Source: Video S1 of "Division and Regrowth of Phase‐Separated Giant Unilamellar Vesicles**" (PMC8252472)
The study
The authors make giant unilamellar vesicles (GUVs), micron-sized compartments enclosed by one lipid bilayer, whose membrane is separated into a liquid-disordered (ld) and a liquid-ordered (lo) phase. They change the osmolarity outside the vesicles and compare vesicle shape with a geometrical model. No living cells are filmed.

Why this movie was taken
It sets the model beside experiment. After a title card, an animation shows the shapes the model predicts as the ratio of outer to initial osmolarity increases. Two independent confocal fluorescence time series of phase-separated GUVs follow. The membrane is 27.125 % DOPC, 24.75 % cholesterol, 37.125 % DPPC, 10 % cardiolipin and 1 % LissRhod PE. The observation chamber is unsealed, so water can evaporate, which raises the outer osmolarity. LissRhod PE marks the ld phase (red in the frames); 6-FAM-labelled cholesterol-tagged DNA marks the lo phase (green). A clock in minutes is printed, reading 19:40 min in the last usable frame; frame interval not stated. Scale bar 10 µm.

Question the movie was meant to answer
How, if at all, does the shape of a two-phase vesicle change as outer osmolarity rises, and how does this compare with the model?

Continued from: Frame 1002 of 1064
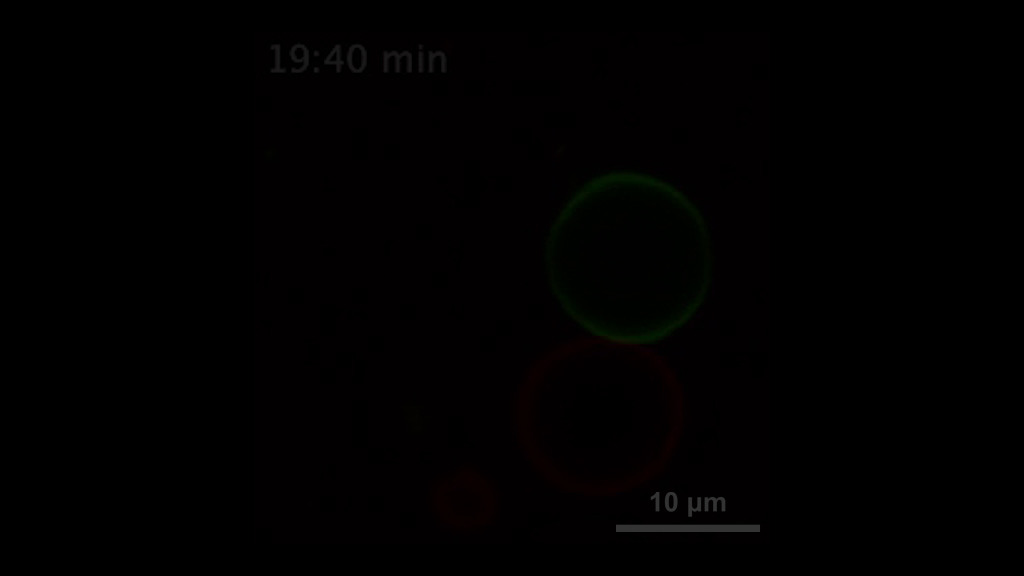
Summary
Each vesicle is a single lipid bilayer whose ld and lo phases meet along a costly boundary. Line tension favours shortening that boundary, but a taut sphere has no spare membrane. Water loss to a more concentrated outside should supply the slack, with no proteins needed.

The calculated vesicle begins as a two-domain sphere at C/C0 = 1.000, has two lobes joined by an open neck at 1.234, and ends as two touching spheres at 1.414.

The first real vesicle starts as a sphere about 14.5 µm across. Its waist narrows slowly at the phase boundary to about 9.2 µm by 29:20, then closes to nearly a point by 30:40. The ld lobe is briefly stretched, rounds up again and fills with ld threads by 33:00.

The second vesicle is already constricted at 00:00, with a neck about 6.5 µm wide. It narrows to just over 5 µm by 05:00 and about 2 µm by 11:40. From about 13:20 no opening is visible, and at 19:40 the two lobes, each about 11 µm across, still touch.

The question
As outer osmolarity presumably rises, both two-phase vesicles constrict at their phase boundary until two rounded, single-phase lobes touch. Together they cover the model's sequence: the first shows sphere to waist, the second waist to closed neck (compare frames 210, 345 and 414).

The match is in shape rather than in measured osmolarity, which the movie does not report; my ratios come from the shapes and cannot independently test the model. The first vesicle departs from it at the end: its shape fits a ratio of only about 1.13 at 29:20, yet the neck closes about 80 seconds later, and spare ld membrane then appears as threads. The movie has no constant-osmolarity control. In a companion movie a two-phase vesicle stays round for about two minutes before its osmotic trigger, which is too short to stand in for one. Scission is not shown in either vesicle.

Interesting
1. The first vesicle's neck closes abruptly as the lo lobe trails a membrane tube and neighbours move faster. Pulling or flow may have completed what osmosis began; a sudden local rise in osmolarity could also do it, as osmolarity released by light closes another vesicle within seconds in the companion movie. Repeating this in a still, sealed chamber with a controlled osmotic ramp would separate them.

2. After closure the first vesicle's ld lobe fills with threads, probably tubes holding slack membrane. Inward tubes store excess area in other charged vesicles concentrated by evaporation (PMC6081385). The second vesicle shows none; its ld lobe only flattens. A dye in the outer solution would show whether the threads are inward tubes, and three-dimensional area measurement would show how much membrane they take.

3. The closed lobes remain together in both vesicles instead of drifting apart. A thin tether or adhesion could hold them. Theory suggests that low line tension with moderate spontaneous curvature is unlikely to cut a closed neck (PMC10784401). Bleaching one lobe and watching for lipid exchange, with z-stacks and a lumen dye, would test membrane and lumen continuity separately.

